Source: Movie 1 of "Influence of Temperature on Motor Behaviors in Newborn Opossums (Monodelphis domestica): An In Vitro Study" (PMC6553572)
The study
The authors eject small volumes of liquid at different temperatures toward the face of semi-intact in vitro preparations of newborn opossums (postnatal days 0-4) and score forelimb movements or record triceps activity, to test whether facial thermosensation can influence motor behavior.

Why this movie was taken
It illustrates the visual scoring of forelimb behavior. It shows one P1 preparation, eviscerated, decerebrated and pinned dorsal side up, with facial skin kept and forelimbs free to move, in superfused physiologic solution. The stimulus is liquid at bath temperature (22°C), about 0.1-0.3 ml, ejected by hand from a syringe with an 18-G needle toward the snout; it starts at the beginning of the video. Single grayscale view through a surgical microscope, no fluorescent marker. The dark object at the right is not labelled, but is probably the ejection needle. The methods give a camera rate of 12.8 frames/s; no clock or scale bar is visible.

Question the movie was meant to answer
What, if anything, do the forelimbs do after bath-temperature liquid is ejected toward the snout?

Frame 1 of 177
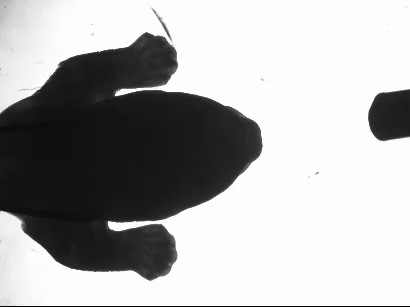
This newborn opossum at P1 is a brainstem and spinal cord still connected to facial skin and working forelimbs. Monodelphis is born very immature, and its precocious forelimbs pull it to a nipple while the hindlimbs are still rudimentary. In the intact newborn, trigeminal afferents from the snout carry touch and probably temperature to the brainstem, whose descending pathways can excite cervical motoneurons driving shoulder and elbow muscles, including triceps, the elbow extensor. Decerebration removes forebrain control, so a forelimb response to the face would have to run through the brainstem and cord.

Liquid at bath temperature adds little or no thermal contrast, so it mainly asks whether flow and pressure on the snout are enough to move the limbs. A response would point to mechanosensation, though spontaneous movement or passive drag by the jet could look similar.

For now the forelimbs hold a nearly symmetrical posture, with the elbows bent and both paws forward beside the head, their short digits bunched. The snout faces the probable needle across open bath. The backlit trunk is too opaque to show muscle, and one frame cannot separate rest from movement, so this posture is the baseline.

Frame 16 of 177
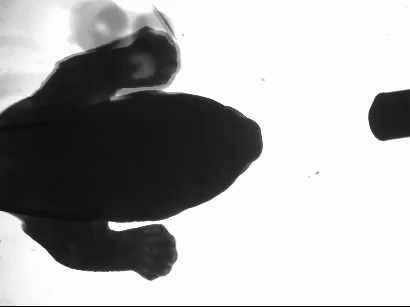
The motor system shows no visible activity through frame 13, but this stretch carries little information. The file repeats each picture three times, so these are only five distinct pictures, about 0.4 s if each is one camera exposure, and they are so nearly identical, even in their noise, that they may be a held still. They give neither limb movement nor a firm case against an early reflex.

By frame 16, one forelimb has a second edge just outside its original outline, along the paw and forearm, while the opposite limb and the snout hold still. The picture combines several moments, with ghosted bubbles beside and over that limb, and the filament near the paw is doubled too. One-sided shoulder muscle activity could shift a limb outward, but the inert filament has shifted as well, so refraction around the bubbles or passive displacement by moving fluid explains it better.

The bubbles are the first sign that bath fluid is moving, probably because of the ejection. Specks between snout and needle have not moved, so the jet cannot be traced to the facial skin. I would not score this as a movement or assign it to trigeminal drive; a sustained change in joint angle would be needed.

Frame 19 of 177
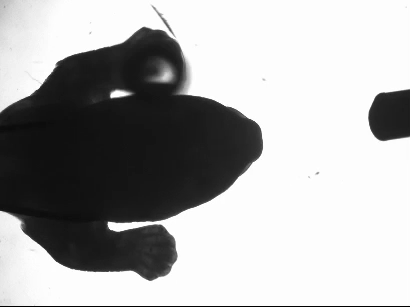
The forelimbs show no scorable movement about 0.5 s in, if each distinct picture is one camera exposure. The limb that had a doubled outline has a single edge again, but its paw lies outward and forward of baseline by nearly a tenth of a paw's width, and the forearm and elbow edges are shifted less. The opposite forelimb and the head hold their baseline posture.

A round, dark-rimmed object with a bright centre, almost certainly an air bubble, now lies over the paw and the gap beside the head. The inert filament ahead of the paw has shifted outward by about the same amount as the paw, and the edge of the head facing the bubble has shifted slightly the other way. Displacement away from the bubble on every side fits the bubble and its raised fluid surface acting as a lens, better than the shoulder or elbow muscles moving one limb, although a small passive or active movement beneath cannot be excluded. The bubble hides the digits, so finger or wrist flexion there could be missed.

The bubble's arrival suggests that bath fluid is moving around this limb, probably because of the ejection, yet no clear reflex has followed so far.

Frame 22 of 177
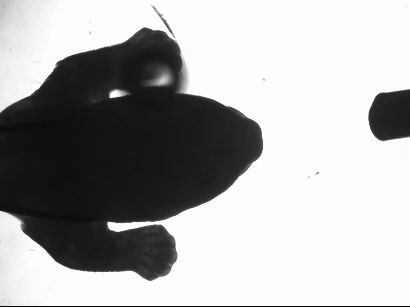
The forelimbs still give no scorable response to bath-temperature liquid about 0.5 s in, if each distinct picture is one camera exposure. The free limb keeps its elbow angle and bunched digits, and the snout has not turned. The bubble has slid slightly back along the other paw, uncovering a little more of its front edge. That paw's outer edge still lies outward of baseline by a little under a tenth of its width, but the filament beside it keeps a similar offset, so refraction around the bubble explains the shift better than shoulder abduction.

The bubble moves while the limb's outline follows it only slightly, so local flow does not visibly carry the limb along, though this does not tell us how strongly the jet pressed on the snout. Any trigeminal mechanosensory input has probably not brought cervical motoneurons to a level that moves the shoulder or elbow. Weak or balanced muscle activity without movement would be invisible here, and the bubble still hides part of one paw.

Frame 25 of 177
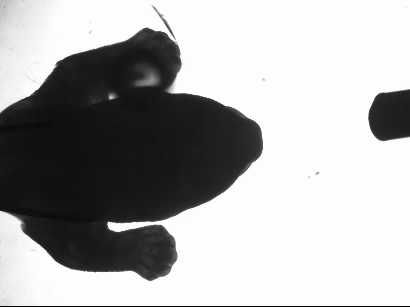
The forelimbs still give no scorable response to bath-temperature liquid about 0.6 s in, if each distinct picture is one camera exposure. The bubble has slid further back from the paw toward the forearm, uncovering most of the paw's front edge. The digits there look bunched, much as in the baseline, which makes sustained finger extension under the bubble unlikely. The small gap between forearm and head looks narrower because the bubble now shades it. The outer wrist and forearm edges lie slightly further from the head than at baseline, the opposite of what drawing the limb in would give.

That outward shift is now largest at the wrist, while the shift at the front of the paw is easing as the bubble leaves it. A displacement that travels with the bubble is more likely optical than muscular. The bubble's tailward drift fits bath fluid moving back from the snout, but does not show that the jet struck facial skin. If facial mechanoreceptors were activated, their drive has probably stayed below what cervical motoneurons need to move the limb, or any response is still to come.

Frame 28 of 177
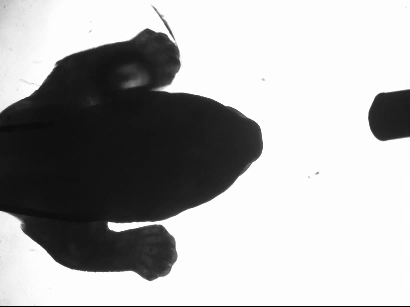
The forelimbs still give no scorable response to bath-temperature liquid about 0.7 s in, if each distinct picture is one camera exposure. The bubble has drifted further back onto the forearm, leaving nearly the whole paw clear; its short digits are bunched and flexed much as in the baseline. That makes a sustained finger or wrist movement hidden under the bubble unlikely, although a twitch that came and went while it was covered cannot be excluded.

The bright gap between forearm and head has almost gone, because the bubble's dark rim has moved over it. The outer forearm edge has shifted away from the head, by about a tenth of a paw's width at the wrist, so this is not shoulder adduction. The paw is moving back toward its baseline outline as the bubble leaves it, and the nearby filament is returning in step, which fits refraction better than a muscle relaxing. The opposite limb and snout show no comparable change, so any facial mechanosensory drive has still probably not recruited enough cervical motoneurons to move a joint.

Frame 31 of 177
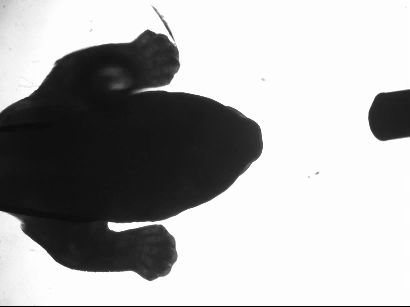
The forelimbs still give no scorable response to bath-temperature liquid about 0.8 s in, if each distinct picture is one camera exposure. The bubble has slid further back along the forearm toward the elbow, leaving the paw fully clear, with its short digits bunched and flexed as in the baseline. The front of the gap between this paw and the head has reopened as the bubble's rim moved off it, which supports shading rather than shoulder adduction as the reason it had narrowed.

The wrist has eased back toward the head, while the forearm and elbow edges bulge further outward, by about a tenth of a paw's width at mid-forearm. The bulge has therefore moved along the limb with the bubble. A contracting muscle would turn a joint and carry the paw, so refraction or a slight passive nudge is likelier, though a very weak movement cannot be ruled out. The opposite limb and the snout show no comparable change, so there is no sign of bilateral recruitment by brainstem pathways.

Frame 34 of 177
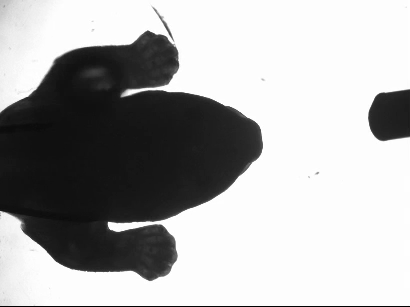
The forelimbs remain essentially at rest about 0.9 s in, if each distinct picture is one camera exposure, and the preparation still gives no clear response to the bath-temperature liquid. The bubble has moved back over the elbow region, uncovering more of the forearm and of the gap beside the head. That again argues that the gap had been shaded, not closed by shoulder adduction.

Along the same limb, the wrist edge now lies slightly closer to the head, while the edge near the elbow bulges further out, by about a tenth of a paw's width. The paw is almost back to its baseline outline, and its digits stay bunched. Because this contour change travels with the bubble, refraction or slight passive rocking of a relaxed limb probably explains it better than elbow flexion, though weak one-sided muscle activity cannot be excluded. The opposite forelimb and snout show no comparable change, so any facial mechanosensory drive has still not produced visible bilateral movement.

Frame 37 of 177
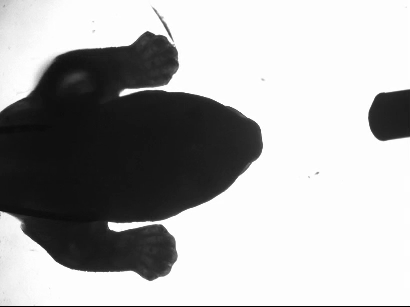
The forelimbs are still at rest about 0.9 s in, if each distinct picture is one camera exposure, so the preparation has given no scorable response to bath-temperature liquid. The bubble has slid further back, from the elbow region toward the upper arm, and more of the inner forearm and its gap with the head is clear again.

The bulge on the outer elbow has not grown into a bend: the contour there has smoothed, and a soft shadow now lies further back, beside the upper arm. A distortion that keeps pace with the bubble fits refraction and shading better than elbow flexion by the limb's own muscles, which should also have swung the paw. Instead the wrist and bunched digits have settled close to their baseline places. A slight passive rocking of the relaxed limb remains possible.

The opposite forelimb and snout show no comparable change, so any mechanosensory drive from the face has probably remained too weak to produce joint movement.

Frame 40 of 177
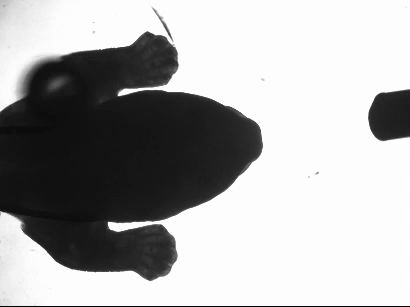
The forelimbs are still at rest about 1.0 s in, if each distinct picture is one camera exposure, so bath-temperature liquid has not yet evoked a scorable movement. The bubble has slid further back over the upper arm toward the shoulder, and its blurred rim now stands out past the limb's edge into open bath. This supports reading the earlier outer bulge and soft shadow as the bubble's, not as elbow flexion.

As the bubble clears the forearm, the outer edge toward the elbow looks straighter and lies slightly closer to the head, while the wrist, bunched digits and gap beside the head hold their places. Active elbow or shoulder movement should have carried the paw along, so loss of the bubble's distortion is the likelier cause. The bubble now hides the upper arm, where a small shoulder movement would be hard to see.

The opposite forelimb and snout are unchanged, giving no sign that facial input has recruited forelimb motoneurons enough to move a joint.

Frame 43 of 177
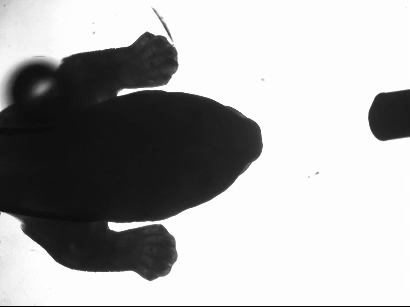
The forelimbs are still at rest about 1.1 s in, if each distinct picture is one camera exposure, and the preparation has given no scorable response to bath-temperature liquid. The bubble has slid off the back of the elbow into the angle between upper arm and trunk, so the elbow's outer corner is now exposed. It is bent, and the forearm runs forward from it almost as at baseline, with the wrist, bunched digits and gap beside the head in place. A sustained elbow flexion or extension hidden by the bubble is therefore unlikely, and the earlier bulge there is better explained by the bubble. The rear of the upper arm and the shoulder are still partly covered.

The opposite forelimb and snout have not moved either. The bubble's continued tailward drift shows that bath fluid is probably still moving along the body, yet neither that flow nor any facial mechanosensory input has visibly moved a joint.

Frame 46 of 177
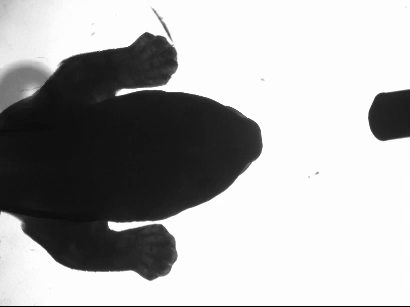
The forelimbs are still at rest about 1.2 s in, if each distinct picture is one camera exposure, so bath-temperature liquid has not yet evoked a scorable movement. Only a pale, see-through trace of the bubble remains, because the picture blends a moment with the bubble and one without it; the bubble has burst or left. The rear edge of the upper arm can now be followed from the bent elbow to the shoulder and trunk. The elbow corner, forearm, wrist and bunched digits are back on their baseline outline, so the limb was not held in a changed posture under the bubble, although a brief shoulder twitch while it was covered cannot be excluded.

The opposite forelimb and the snout have not moved either. Any facial mechanosensory input has probably stayed too weak to bring cervical motoneurons to produce movement, though muscle activity too small to turn a joint would not show here. With both limbs clear, a later shoulder or elbow movement should be easier to score.

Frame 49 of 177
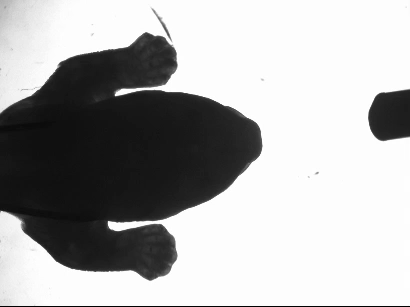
The forelimbs are still at rest about 1.3 s in, if each distinct picture is one camera exposure, and bath-temperature liquid has not yet evoked a scorable movement. With the last trace of the bubble gone, the rear edge of the upper arm runs unobstructed from the bent elbow to the shoulder and flank, and it follows the same line as in the first picture. The shoulder was therefore not held in a different position behind the bubble. The forearm, wrist and bunched digits also match, as do the opposite limb and the snout.

The absence of a sustained posture change now rests on a clear view of both limbs. Facial mechanoreceptors may not have been strongly activated, or their brainstem drive may have stayed below what cervical motoneurons need to move a joint; the silhouette cannot separate these. Stillness alone also does not show that the motor pathway is responsive, which would need a later movement or a stronger stimulus.

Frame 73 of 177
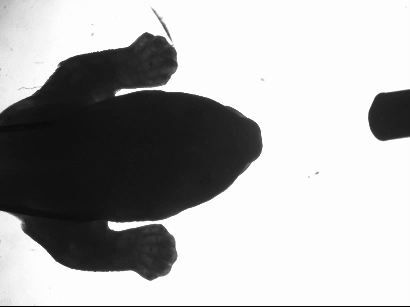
The forelimb motor system stays at rest through about 1.9 s, if each distinct picture is one camera exposure. Both elbows keep their bend, the digits of both paws remain bunched, and the snout holds its line in every picture of this stretch. Both limbs are unobstructed for about 0.6 s here, so the absence of movement is more secure than while the bubble covered one of them. Only a twitch too brief or too small to show between successive pictures could have been missed.

A short-latency trigeminal reflex should have appeared by now. In similar newborn preparations, firm pressure on the snout skin activates the triceps of both sides after about 100-140 ms [PMC4746123], while well over a second has passed since fluid first visibly moved. The stillness therefore fits bath-temperature flow being too weak a stimulus to recruit the limbs. The preparation also shows no visible spontaneous forelimb activity here, so any later movement would stand out, but its long delay would make a direct link to the ejection less certain.

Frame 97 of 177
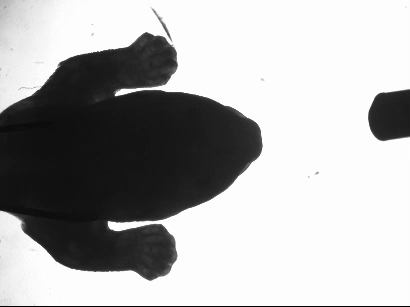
The forelimb motor system remains at rest through about 2.5 s, if each distinct picture is one camera exposure. Both elbows keep their bend, the bunched digits of each paw hold their outline, and the gaps between forearms and head neither widen nor close, so neither shoulder has abducted or adducted. The head has not turned or lifted enough to alter its outline.

This lengthens the unobstructed quiet period to a little over 1 s and adds to the evidence that bath-temperature liquid evoked no sustained forelimb response. No drifting bubble now reports fluid movement, so whether the face is still being stimulated is unknown; if the ejection has ended, cervical motoneurons are probably receiving little phasic facial drive, with no delayed or rebound movement visible. The continued lack of spontaneous movement also fits low resting excitability in this decerebrate preparation, so stimulus weakness and poor motor responsiveness still cannot be separated.

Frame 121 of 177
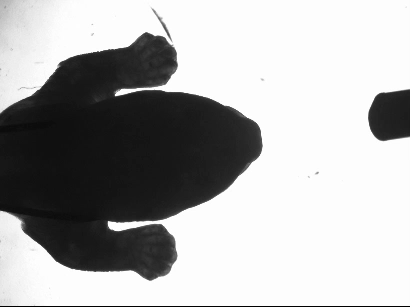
The forelimb motor system stays at rest through about 3.1 s, if each distinct picture is one camera exposure. Both elbows, the bunched digits, the gaps beside the head and the snout keep their outlines, so no joint has visibly moved during nearly 2 s of clear view.

That span, 24 pictures, is long enough to include at least one cycle of alternating forelimb movement: in this study's companion movie with cold liquid, a P1 preparation repeats the forward reach of one limb after about 14 pictures. The cervical circuits that generate that rhythm are therefore not producing limb movement here, either spontaneously or after the ejection. This fits bath-temperature liquid giving too little thermal or mechanical drive through trigeminal and brainstem pathways to recruit the limbs. The cord may still be capable of responding, since neither subthreshold activity in motoneurons nor muscle activity too weak to turn a joint would show in this silhouette.

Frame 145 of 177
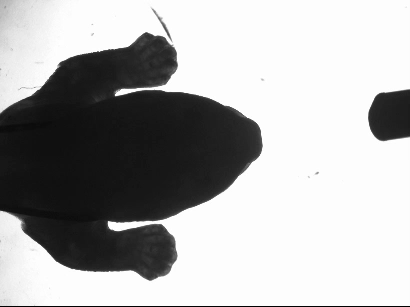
The forelimb motor system stays at rest through about 3.8 s, if each distinct picture is one camera exposure. Both elbows keep their bend, the bunched digits and the gaps beside the head hold their outlines, and the snout has not turned, so about 2.5 s of clear view now contains no visible joint movement.

The posture neither sags nor drifts, which fits limbs resting passively, held by tissue stiffness and buoyancy, although steady low-level muscle tone would look the same. The movie does not show when the ejection ended, so how much facial input remains is unknown; a movement starting this late would be hard to tell from spontaneous activity. The trial therefore continues to look like a non-response to bath-temperature liquid. Whether the same preparation would move to a colder or warmer ejection, which would add thermal drive to a similar mechanical one, cannot be judged from this movie.

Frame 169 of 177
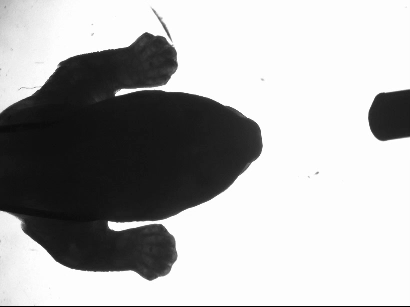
The forelimb motor system stays at rest through about 4.4 s, if each distinct picture is one camera exposure, with only a fraction of a second of movie left. Both elbows, the bunched digits, the gaps beside the head and the snout keep their outlines, so the unobstructed view now covers about 3 s without a visible joint movement.

The answer this trial gives is that P1 forelimbs made no scorable movement after bath-temperature liquid was ejected toward the snout. The only early changes followed the bubble, not a joint. The simplest reading is that fluid with little thermal contrast gave trigeminal afferents too weak an input for brainstem pathways to bring cervical motoneurons to effective firing. A jet that missed the face, or an unresponsive preparation, would look the same, and a small twitch beneath the bubble or muscle activity without movement could have been missed. Facial touch can drive the forelimbs at this age: firm pressure on the snout activates the triceps on both sides in similar preparations [PMC4746123]. One trial of gentle flow therefore shows a non-response, but cannot show that facial mechanosensation is ineffective or that temperature is what matters.

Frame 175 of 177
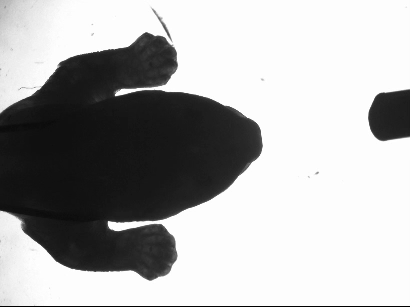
The forelimb motor system stays at rest through about 4.5 s, if each distinct picture is one camera exposure, in the last picture of the movie. Both elbows, the bunched digits, the gaps beside the head and the snout keep their outlines, and no twitch appears in the final two pictures, so the trial still reads as a non-response to bath-temperature liquid.

With no limb movement I would score at any point, the cervical motoneurons have probably stayed below the firing needed to turn a joint, both as fluid first moved past the limb and in the seconds that followed. The absence of spontaneous movement makes this a quiet baseline for comparison with colder or warmer ejections. It also means this movie contains no positive sign that the pathway from face to forelimb was working, which only a response in another trial of the same preparation could supply.

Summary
In the newborn opossum, facial afferents can excite brainstem neurons whose descending axons reach the cervical motoneurons that move the forelimbs. In this decerebrate P1 preparation, that pathway produced no movement I would score. Both elbows stayed bent, with paws forward and digits bunched. The file repeats each picture three times, so it holds 59 distinct pictures, about 4.6 s if each is one 12.8-per-second exposure; some pictures blend several moments, so elapsed time is uncertain. The first five may be a held still.

From about 0.4 to 1.2 s (frames 16-46), a bubble passed back along one forelimb. The limb's outline shifted outward by about a tenth of a paw's width, first at the paw (frames 19-25), then at the wrist and forearm (25-34), then at the elbow (34-37), and returned to baseline. The inert filament and specks beside it shifted away from the bubble too, and the facing edge of the head shifted slightly the opposite way. The bubble therefore probably bent the view like a lens, although slight passive limb movement remains possible. From frame 49 on, both limbs were unobstructed and motionless in every picture, so motoneuron output probably stayed below what turns a joint.

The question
After bath-temperature liquid was ejected, the forelimbs made no movement I would score as a response. The movie answers this clearly for large or sustained movements, and partly for small, early ones. Frames 1, 97 and 175 show matching limb postures. Frames 16-46 are less certain because the bubble distorts or hides one limb, though the other stays still. In the companion movie with cold liquid, limb outlines of a P1 preparation begin to shift by frames 13-16 and both limbs then make large, alternating reaches with spread digits, so a response of that kind would have been obvious here. That contrast fits an effect of temperature, but two single trials do not prove it. The movie cannot say why there was no response: weak facial input, a jet that missed the face, or an unresponsive preparation would look alike. Touch is not ineffective at this age, since firm snout pressure activates both triceps within about 100-140 ms in similar preparations [PMC4746123].

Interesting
First, both forelimbs keep a nearly mirror-symmetrical, flexed posture without drifting. This could reflect passive joint and tissue stiffness or balanced muscle tone; I favour passive stiffness, with low confidence. Flexor and triceps EMG before and after neuromuscular block would separate them.

Second, no spontaneous forelimb movement appears over about 3 s of clear view, longer than two cycles of the cold-evoked rhythm counted in pictures. Cervical circuits might be weakly excitable without forebrain or other input, or bouts may simply be infrequent. The quiet is fairly certain, the cause is not. Long recordings before and after decerebration, plus electrical stimulation of the cord or trigeminal nerve, would test excitability.

Third, how strongly the jet stimulated the face is unknown. The bubble shows fluid movement beside the limb, but specks between snout and needle stay put. Similar specks also hardly move in the cold-liquid movie while the limbs respond, so they are probably stuck to the dish and their stillness does not show weak flow. Tracer particles or dye in the ejected liquid, with trigeminal recordings, would show whether the stimulus reached facial skin and activated afferents.

